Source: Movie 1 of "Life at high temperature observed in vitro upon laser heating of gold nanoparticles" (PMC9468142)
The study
The authors heat a microscopic area within a microscope's field of view by shining an infrared laser (800 nm) on a coverslip covered with light-absorbing gold nanoparticles, and test this as a way to observe living heat-loving microorganisms.

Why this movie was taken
It belongs to the demonstration with Geobacillus stearothermophilus, a rod-shaped, motile, aerobic bacterium with an optimum around 60–65 °C. The cells are unlabelled, in LB medium in a thin liquid layer (about 15 µm) between two coverslips. According to the text, samples were pre-incubated for 1 h at 60 °C before imaging. Single panel, greyscale transmitted-light image. Printed labels give the time (0h00 to 4h15; about 5 min per frame, from the frame count) and the laser state (OFF/ON). Coloured contours are isotherms, some labelled 40, 50 and 60 °C; the red disc probably marks the laser-illuminated area, but no label says so. Scale bar 20 µm. The movie's own caption is only "Movie 1".

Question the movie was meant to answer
What do the bacteria do over several hours when the laser heats part of the field, when does any change start, and does it depend on position relative to the isotherms?

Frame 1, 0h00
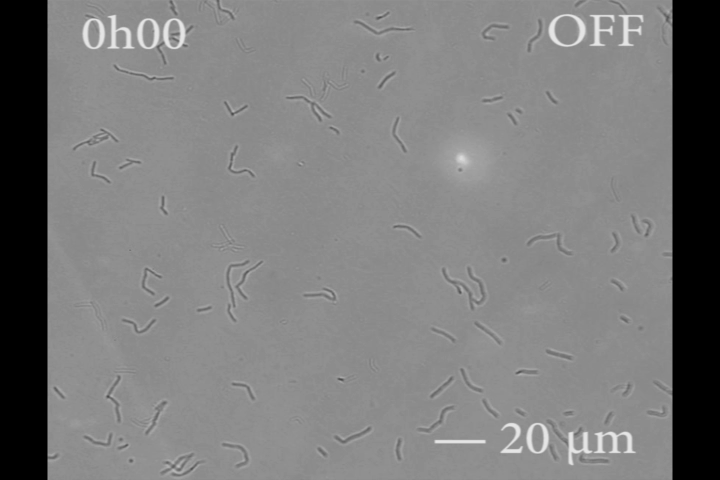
The system is a sparse population of Geobacillus stearothermophilus, a rod-shaped thermophile whose enzymes, ribosomes and membrane work best near 60–65 °C. In warm, aerated LB, such a cell respires, elongates by inserting new wall along its sides, and divides across its middle. Near room temperature its metabolism is known to be too slow for growth, though the cell survives.

The laser is still off and no isotherms are drawn, so the cells are presumably all at a similar temperature, too cool for growth. Single rods several micrometres long lie among bent chains of roughly 20 µm or more. The sharp kinks probably mark division sites where sisters have septated but stayed joined, a likely legacy of growth before imaging, including the hour at 60 °C. Most rods are uniformly dark, with no obvious lysis or bright spores. The faint, double-edged rods are probably cells at another depth in the 15 µm layer, out of focus rather than dead. One frame cannot show whether any cell swims.

Cells sit across the whole field with wide free space between them, so local heating will test whether dormant neighbours resume growth according to their own temperature, how long they take, and whether oxygen or nutrients later limit them.

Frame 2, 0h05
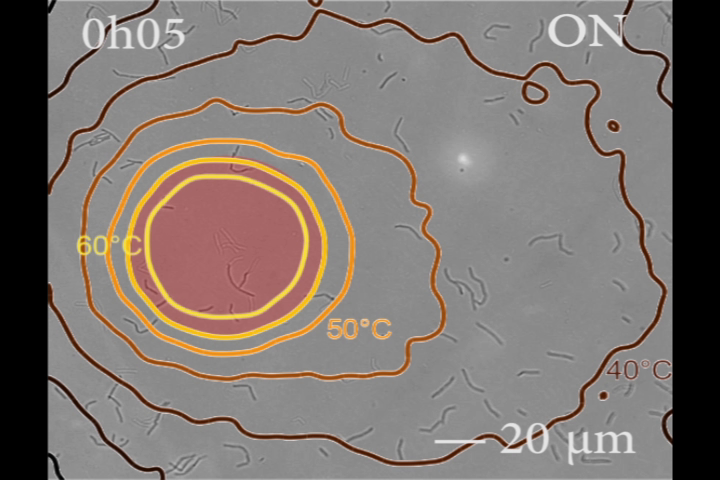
Heating has turned the field into a steep temperature gradient. Cells inside the innermost contour are now at about 60 °C or above, in the range where enzymes and ribosomes of G. stearothermophilus work best, while their neighbours less than a few tens of micrometres away sit near 45–50 °C.

The first visible response is rearrangement, strongest in the hot zone. The two bent chains there have changed posture and now meet, and parts of them have turned faint and double-edged, as has one arm of a nearby bent chain. Adjacent segments remain dark, so these parts have probably tilted out of focus, although heat can also distort the image. The central cluster has been reshuffled too, whereas most cells beyond 45 °C keep their positions.

Early wall elongation pushing on joined sisters, renewed flagellar activity or heat-driven flow could each explain this. A single rod in the hot zone is about as long as before, so growth is not yet established.

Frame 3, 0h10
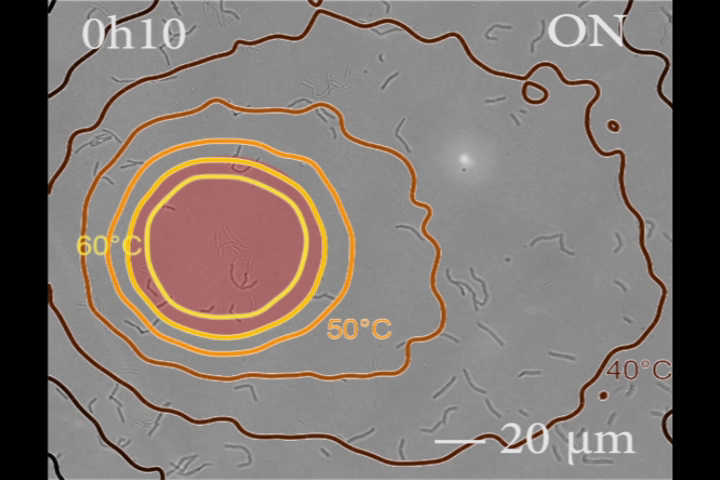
The hot cells are now bending sharply at fixed points, probably where sisters that had already septated are partly separating. Within the heated zone, the far arm of the curved chain has swung about a joint to fold back on itself, a smoothly curved rod near the 60 °C contour has acquired an elbow near its middle, and the isolated hot rod has turned up one end into a hook. In mycobacteria, sudden rupture of the outer wall snaps daughters into a V, but the Bacillus relatives examined resolve their septum gradually [PMC4999543]. Slow cutting of the septum by wall hydrolases, followed by a swing at the weakened joint, is therefore the likelier guess here. Elongation against surface friction could also buckle a weak joint.

The bends are not exclusive to the optimum: a faint pair near 45 °C and a short cell just outside 40 °C also look more kinked. Most cooler cells are unchanged, so heat probably speeds separation rather than strictly gating it. Flow explains folding at individual joints less well. The isolated hot rod is barely longer, at about 7 µm, so net growth remains unproven.

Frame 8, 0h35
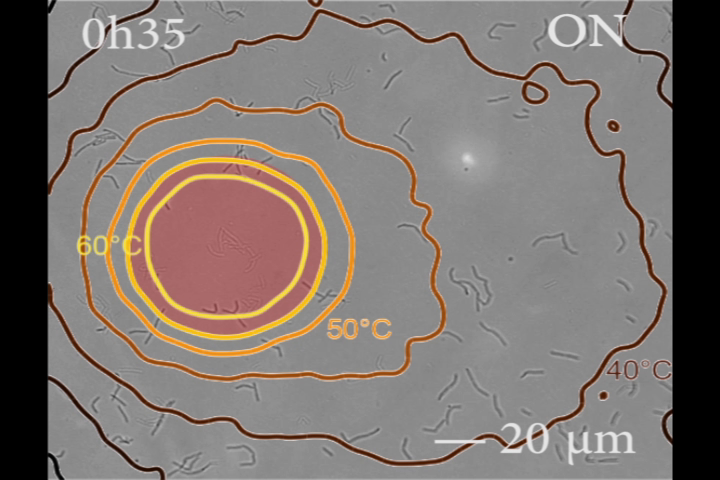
Cells have begun to grow both around the rim of the heated zone and just inside the 60 °C contour, the first sign of net increase. The isolated hot rod keeps its place as a hook and lengthens steadily from about 7 µm at 0h10 to 9.5 µm, which points to wall synthesis rather than arrival. Its neighbour, the end piece of the curved chain, also becomes a longer hook. Between the 50 °C contour and the next one inward, a single bent rod has become a crossing group of several rods, and another group at the upper rim has gained arms, so rod material in that band has nearly doubled since 0h10.

Deeper inside 60 °C, the rest of the curved chain turns from dark rods into a faint, double-edged group, and one piece joins the edge of the central cluster. The area occupied by rods barely falls while the dark part shrinks to a third, so most of these cells have probably left the focal plane, perhaps for the other coverslip, rather than the field. No remains point to lysis.

At 40–45 °C, a V-shaped pair has come apart and two short cells swing within minutes, then hold their pose. Their length changes little, so these cells are probably completing old septa rather than growing quickly.

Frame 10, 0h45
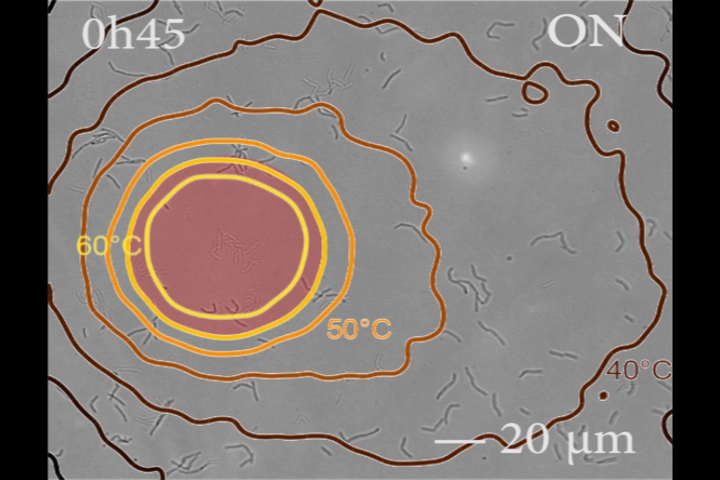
The hottest cells are now growing and dividing. Inside 60 °C, the faint central cluster changes from a few long, joined rods into a branching group of more, shorter rods that splay outward, with the largest step in the last five minutes. Its visible rod area rises by about a tenth, which separation of old septa alone would not give. Wall synthesis and new septation are therefore probably under way, with daughters swinging apart as their shared wall is cut. The faint group left by the curved chain persists near the lower edge of the zone.

The clearest case is the hooked rod just inside the 60 °C contour: staying in place, it reaches about 10 µm, from 7 µm at the start of heating, or roughly one doubling in 75 minutes. The hooked rod beside it also lengthens. The response is still uneven, because a short rod near that contour barely changes and may be in lag or damaged. At 40–45 °C, most cells keep their pose and lengthen by only a few per cent, so the contrast with temperature is sharpening.

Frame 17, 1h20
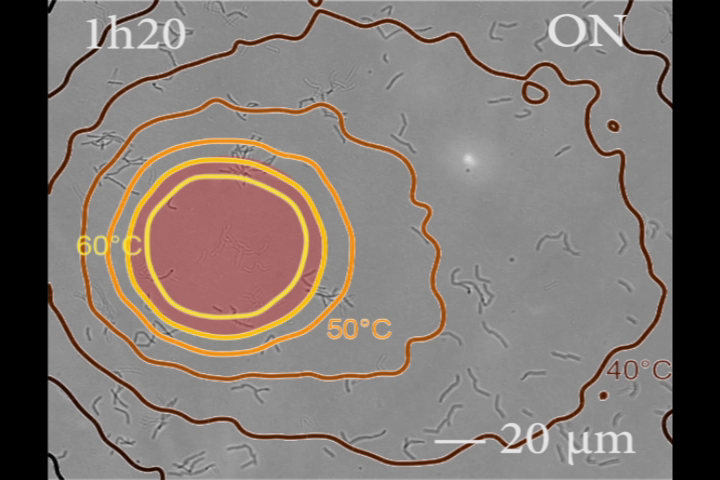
Net growth is now clearest in the warm rim around the laser spot, roughly 45–55 °C, rather than at its hottest centre. The groups at the upper and lower-right rim become denser thickets of crossing rods. On the side facing the 60 °C label, between 45 and 50 °C, a few rods become a branching network. The rod area in these bands rises by about 30% over half an hour while the rods stay clustered, so local wall synthesis and division explain it better than arriving swimmers.

Inside 60 °C, the cells divide but do not keep their daughters. The 10 µm hooked rod separates into two rods at 0h50 while its neighbour folds into a closed loop; by 1h15 parts of both are gone, leaving two short rods. Detachment is the likeliest loss, as no remains point to lysis. The central cluster shifts and spreads without a clear gain. Poor retention could therefore explain the weak net gain in the centre, although heat stress may contribute.

Between 40 and 45 °C, one group near the spot becomes more branched, but attached chains on the far side are only some 10–15% longer than at the start. Just outside 40 °C, a long chain folds into a V and breaks up within minutes, more consistent with septum cleavage than rapid growth.

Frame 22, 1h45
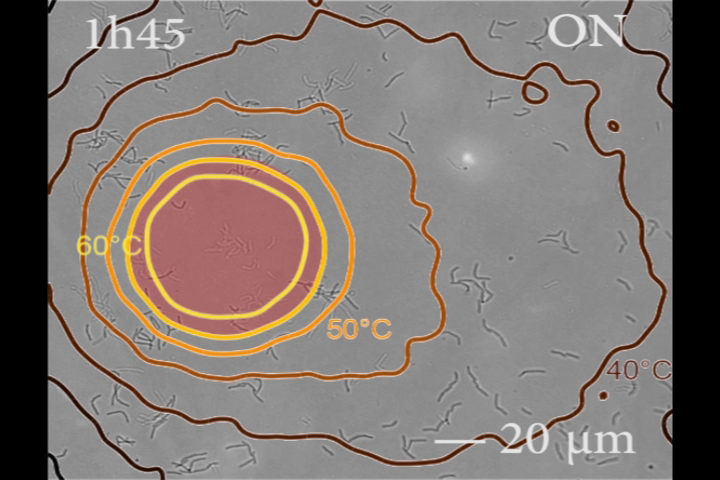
Growth continues around the laser spot, and repeated division with incomplete dispersal is now building microcolonies. At roughly 50–55 °C, the upper-rim thicket gains rods and spreads along the rim, and the rod area of that band rises by a third in 25 minutes. Between 45 and 50 °C, on the side facing the 60 °C label, long bent chains give way to a denser tangle of shorter rods, with the gain spread over successive frames. Wall synthesis probably supplies the new length, while septum cleavage lets sisters splay apart without swimming off.

Groups at or just outside 45 °C also become more crowded, so growth probably extends to that edge. Farther out it is slow but not absent: attached cells and chains at 40–45 °C on the far side are now about 13% longer than at the start of heating, ranging from 4 to 24%. A chain there also breaks into angled pieces, mainly a sign of separation.

Inside 60 °C, the central cluster resolves into shorter, radiating rods and its visible area grows by about a fifth, so division probably continues there with modest net gain. A hooked rod near that contour turns and curls without multiplying, which may reflect stress or a delayed start.

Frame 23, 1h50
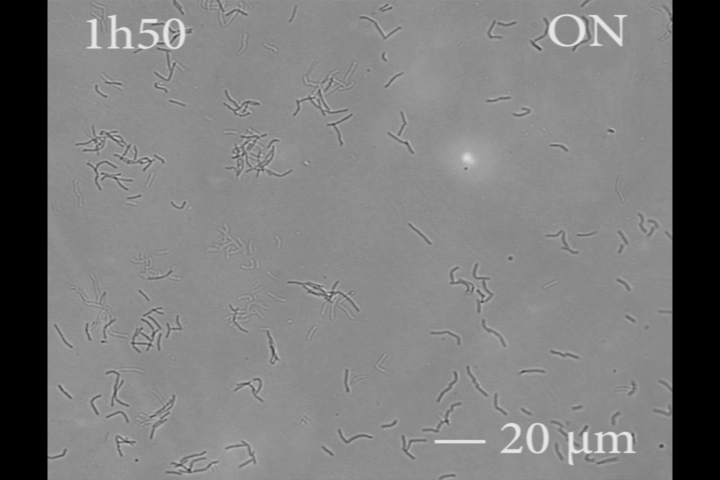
The colonies barely change over these five minutes, and the laser still reads ON, so the missing isotherms are a change of display, not cooling. Without the overlay, the hot-zone population is easier to see. The central cluster, in nearly the same pose, comprises many short, splayed rods, and the second group near the lower 60 °C limit, where the curved chain had gone out of focus, combines faint rods with a dark, kinked chain. Compared with the few long rods seen early on, and with the hooked rod that lengthened and divided nearby, this makes proliferation near 60 °C likely, though arriving cells may add to it.

The upper-rim microcolony is continuous across the former contours, consistent with growth over a range of temperatures. The hooked hot cell stays single, so its neighbours' activity is not universal. Between 40 and 45 °C, most rods also keep their pose, but a thin rod that lay beside the bright spot five minutes earlier is gone, too briefly held to have been more than a visitor.

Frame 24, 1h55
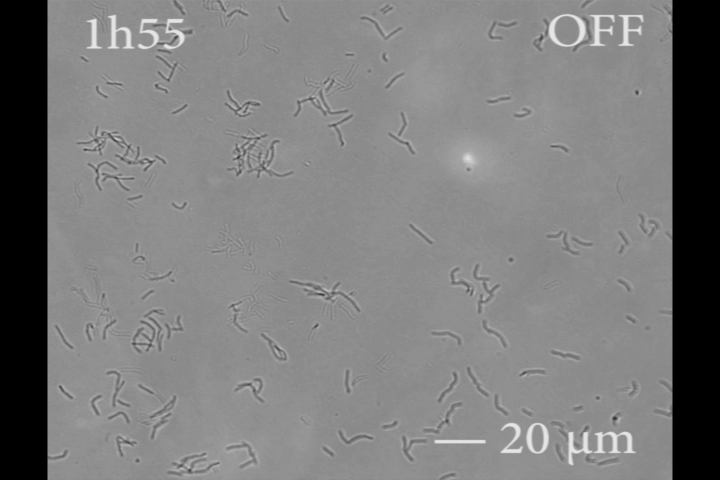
The heat source is now off, so the gradient should have collapsed; over such small distances, cooling is expected within seconds. The newly grown microcolonies nevertheless stay in place with nearly the same rods. Dense groups therefore did not need ongoing heating or heat-driven flow to hold them together, which supports growth with incomplete separation as their origin. No burst of lysis follows the temperature drop.

The cells are not yet motionless. Near the lower edge of the former hot zone, a narrow bundle opens into a loop. In the formerly cooler region, a loose rod swings against its branched neighbours, and one segment of a kinked chain folds outward. Strained joints, residual septum cleavage or Brownian motion could explain this, and some turns may predate the switch-off. The slightly broader rod outlines probably reflect a focus shift, not thickening.

Metabolism and wall synthesis should now slow sharply, but five minutes is too short to show arrest.

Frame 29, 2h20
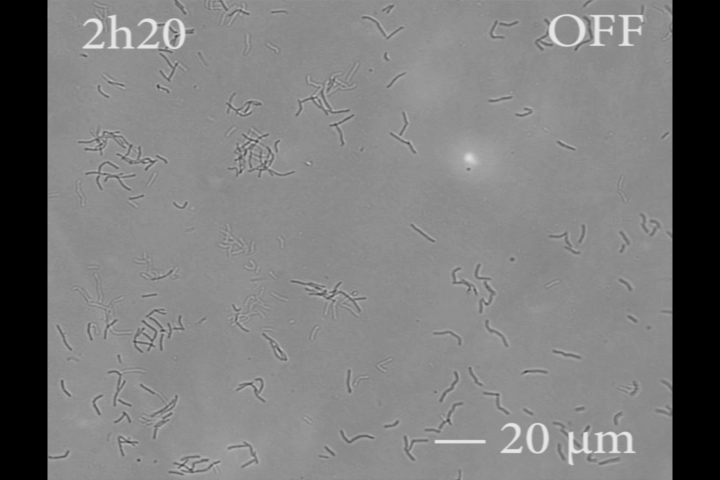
Growth has effectively stopped since the heat was removed. The microcolonies around the former hot spot keep nearly the same rods and branching pattern for 25 minutes, an interval that brought clear gains between 1h20 and 1h45. In the cold, slow enzymes and translation probably stall wall synthesis. Oxygen or nutrient depletion could also slow growth, but the halt's timing favours temperature. The rods persist without obvious mass lysis, so this looks like arrest rather than death, although viability is not tested.

Separation and movement continue at a low level. In the formerly cooler region, a kinked chain loses its end segment, which apparently comes to lie against a neighbouring rod. A curved rod pulls away from the upper-rim colony early on, and a nearby cluster's arm folds late. Residual wall hydrolysis or release of strained joints could explain these. Single short rods turn, appear and vanish between colonies, consistent with drifting or Brownian motion; five-minute sampling cannot show swimming. The central cluster's brighter outlines reflect a focus shift, not new cells.

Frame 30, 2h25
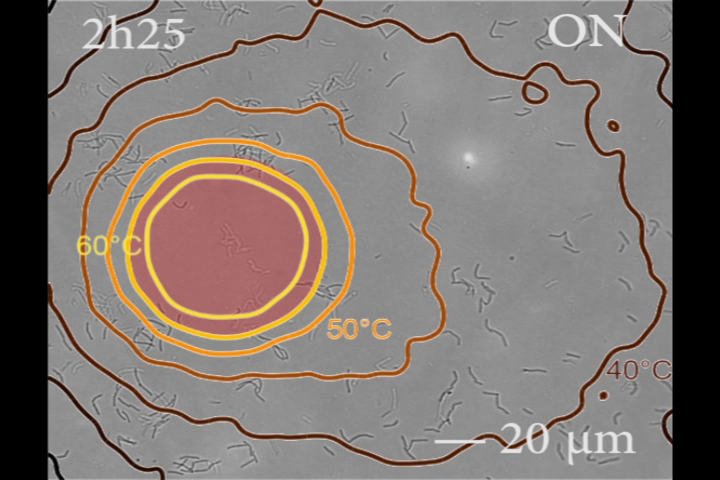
Reheating has restored the gradient, but the cells show no clear growth yet. Even if enzymes and translation recover quickly, five minutes is probably too short for much new wall or division. The upper-rim microcolony and the cluster facing the 50 °C label keep their general form, so the colonies survive warming without mass dispersal or obvious lysis.

The quickest response is again loss and rearrangement, and it is not confined to the heat. Close to the hot zone's edge beside the 60 °C label, a branched group with a dark curved rod disappears, as does a short dark rod next to it, and the central cluster loses rods from its flanks. The hooked cell stays dark and in place. At 40–45 °C on the far side, a straight chain of about 12 µm that had held together through the cold comes apart, one piece turning faint, and other faint loose rods appear. Renewed motility, heat-driven flow or weakening attachment could explain this, as in the early rearrangements, with septum cleavage adding to the chain's break. Renewed growth now would strengthen the case that cooling caused the arrest.

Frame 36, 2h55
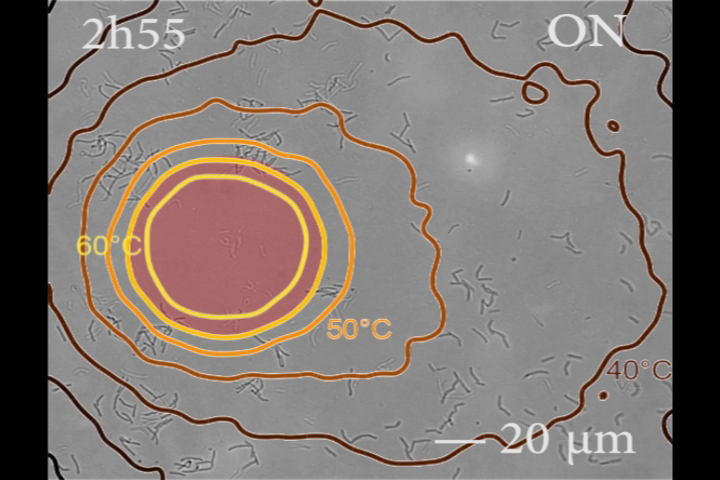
Growth appears to have resumed on the warm flank of the laser spot, which supports cooling as the cause of the earlier arrest. The rod area between 45 and 55 °C rises by about a quarter in 30 minutes, after hardly changing in the cold. On the side facing the 60 °C label, the colonies gain crossing rods over successive frames and become denser tangles, probably through renewed wall synthesis and division. Arriving cells may contribute.

In the 40–45 °C region on the far side, more rods are now scattered between the settled groups, but this is mainly redistribution. New rods appear abruptly at nearly full length; some stay while others vanish within minutes, and the older clusters keep their length and pose. Cells are therefore probably being released, drifting or swimming, then attaching elsewhere, so local crowding here is weak evidence for local growth.

Inside 60 °C, the population thins. The dark kinked chain is lost, and the central cluster occupies about a third less area than at 2h25. The hooked cell turns from dark to faint at 2h30 but keeps its place, so it has gone out of focus, perhaps by lifting off, rather than away. Detachment or defocus is likelier than lysis, though heat damage remains possible.

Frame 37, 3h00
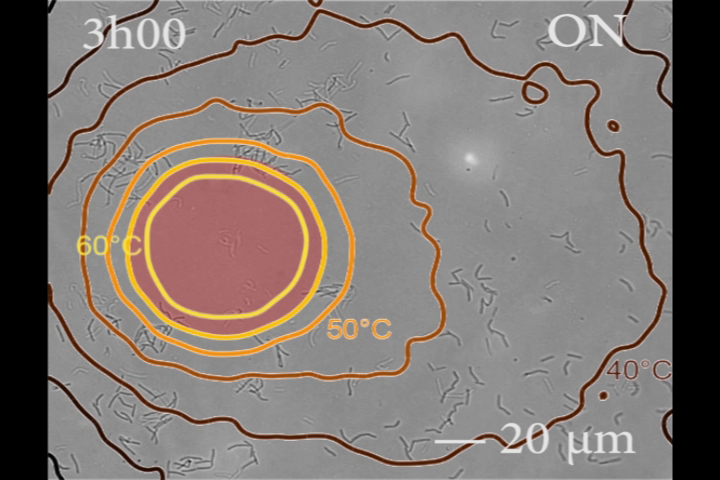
The far side of the 40–45 °C region keeps exchanging loose cells while its attached groups stay put, so redistribution, not growth, dominates there in these five minutes. Beyond the 45 °C contour, several single rods vanish and others appear at nearly full length in open liquid, too abruptly for wall synthesis. Beside a branched group, one short rod turns from lying flat to upright without obvious lengthening, and a dark rod that crossed a neighbouring cluster now stands at its edge, as if it had pivoted or been replaced by another cell. The V-shaped pairs and kinked chains around them barely change. Weakly held cells are therefore probably released and recaptured, by drift or swimming, which this sampling cannot separate.

Inside 60 °C, the central cluster, the faint hooked cell and the small faint group near the lower edge all hold their places, so the thinning there pauses in this interval. The 45–50 °C colonies hold their form, with no clear gain, as expected if growth there shows only over longer intervals.

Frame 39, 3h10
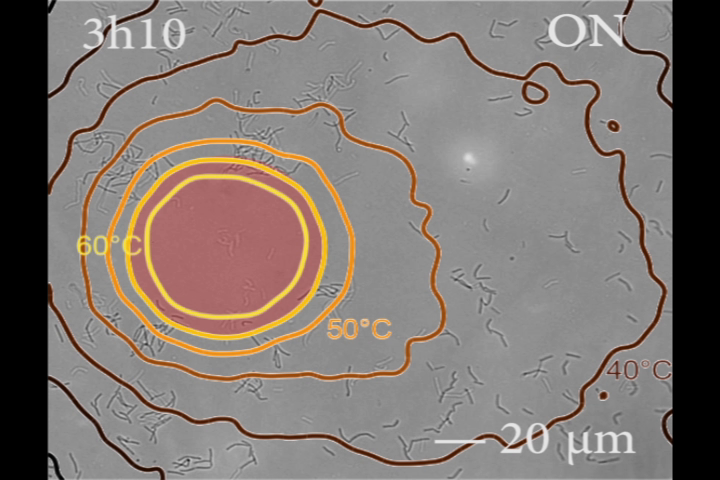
The cells at 40–45 °C on the far side are still mostly trading places rather than multiplying, now with clear examples of both brief visits and longer captures. A dark rod lies against a faint, stationary one for a single time point and is gone five minutes later, leaving its partner in the same pose. Elsewhere, a rod settles just inside the 40 °C contour and is then joined by another, while new rods appear beside a curved cell and across a previously separate pair. Each appears at nearly full length beside cells that have not lengthened, so drift or swimming followed by attachment is likelier than division. Near the 45 °C contour, a bent chain changes shape as its arms shift, probably at weak joints.

The 45–50 °C colonies keep their form, with at most a slight gain in rods. The central cluster persists inside 60 °C, and a few short dark rods appear near the disc's lower edge, probably arrivals, so cells still reach the hot zone despite its thinning.

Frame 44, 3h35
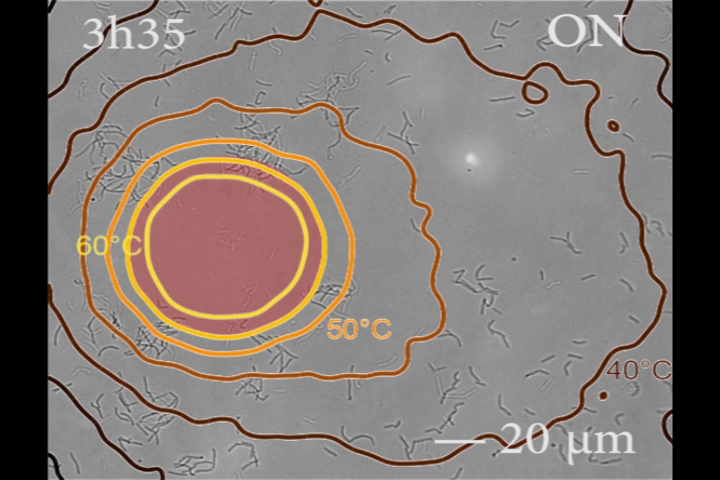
Growth is now clear again in the warm ring around the laser spot, so the cold arrest looks reversible. At roughly 45–55 °C, the colonies on the side facing the 60 °C label gain rods step by step over 25 minutes. The lower one thickens from scattered rods into a dark, crossing tangle, and the upper one and the upper-rim thicket also become denser; between 50 and 55 °C the rod area rises by a quarter. Such gradual gain within existing groups fits wall synthesis and division with incomplete dispersal, though recruited cells may add to it. The colony at the upper 45 °C edge also shows more faint, double-edged rods, probably daughters pushed out of the focal plane.

Between 40 and 45 °C, on the far side, the V-shaped pairs and kinked chains barely lengthen. A crossing rod leaves its partner early, and solitary rods come and go, so exchange still dominates there. Inside 60 °C, the central cluster shrinks by about a third and fades, while the dark arrivals near the lower edge are still there, one of them swung round in place, so they have attached. Dispersal, defocus or heat stress could explain the centre's loss.

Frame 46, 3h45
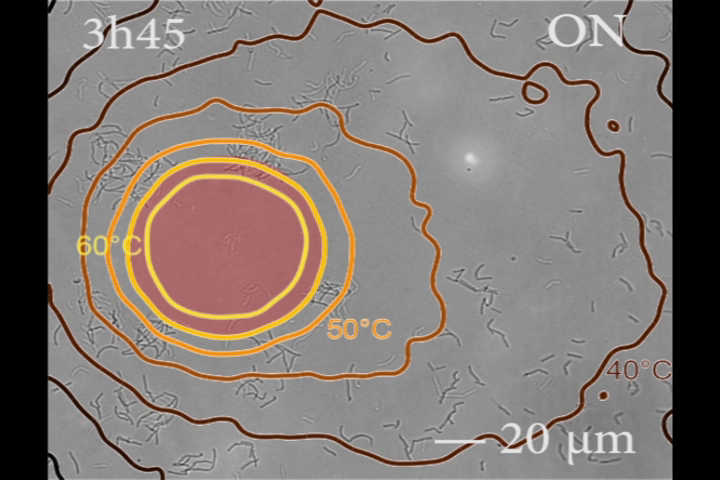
The cells at 40–45 °C on the far side still add to their groups mainly by exchange, not growth. A rod lies across a hook-shaped cell at 3h40 and is gone five minutes later, leaving the hook much as before. Dark single rods nearby disappear and others take up new positions at full length, while one faint bent rod beside them holds its place throughout, probably attached. Just inside 40 °C, a pair turns into a longer, kinked group; that could be one more recruit or a joint swinging open. One arm of an L-shaped pair becomes a thin trace between 3h35 and 3h40. It probably tilted out of focus or broke away, but loss of contents cannot be excluded.

The 45–55 °C colonies keep their form, with at most slight crowding, as expected when division shows only over longer intervals. Inside 60 °C, the dark hooked and bent rods that had settled near the lower edge go one after the other, at 3h40 and 3h45, probably by detaching. The central cluster persists without gain, and the small faint group near the lower edge stays in place with its crossing rods a little clearer, so the hot zone is not simply emptying.

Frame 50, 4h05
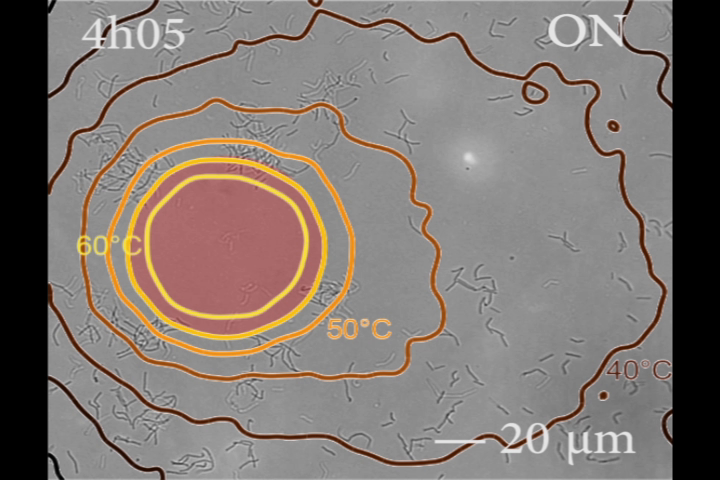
Growth continues slowly in the warm ring, while the 40–45 °C cells on the far side are still changing partners. At roughly 45–55 °C, the upper-rim thicket and the lower colony on the side facing the 60 °C label look somewhat more crowded after 20 minutes, probably through division with incomplete dispersal, although recruitment may add to this.

Farther out, whole chains travel as well as single rods. A bent chain of about 15 µm lies against the hook-shaped cells at 3h50 and is gone by 3h55, too quickly for growth. A dark rod likewise touches the faint bent cell once, then leaves. A V-shaped group near the 40 °C contour loses its lower arm early and stays shorter, probably by detachment. A thin rod that arrives nearby remains to the end, so capture can last. Most attached cells barely lengthen.

Inside 60 °C, the central cluster persists without gain, and a single faint rod beside it is lost. The faint lower group holds its place, so a few cells stay attached at this temperature for more than an hour.

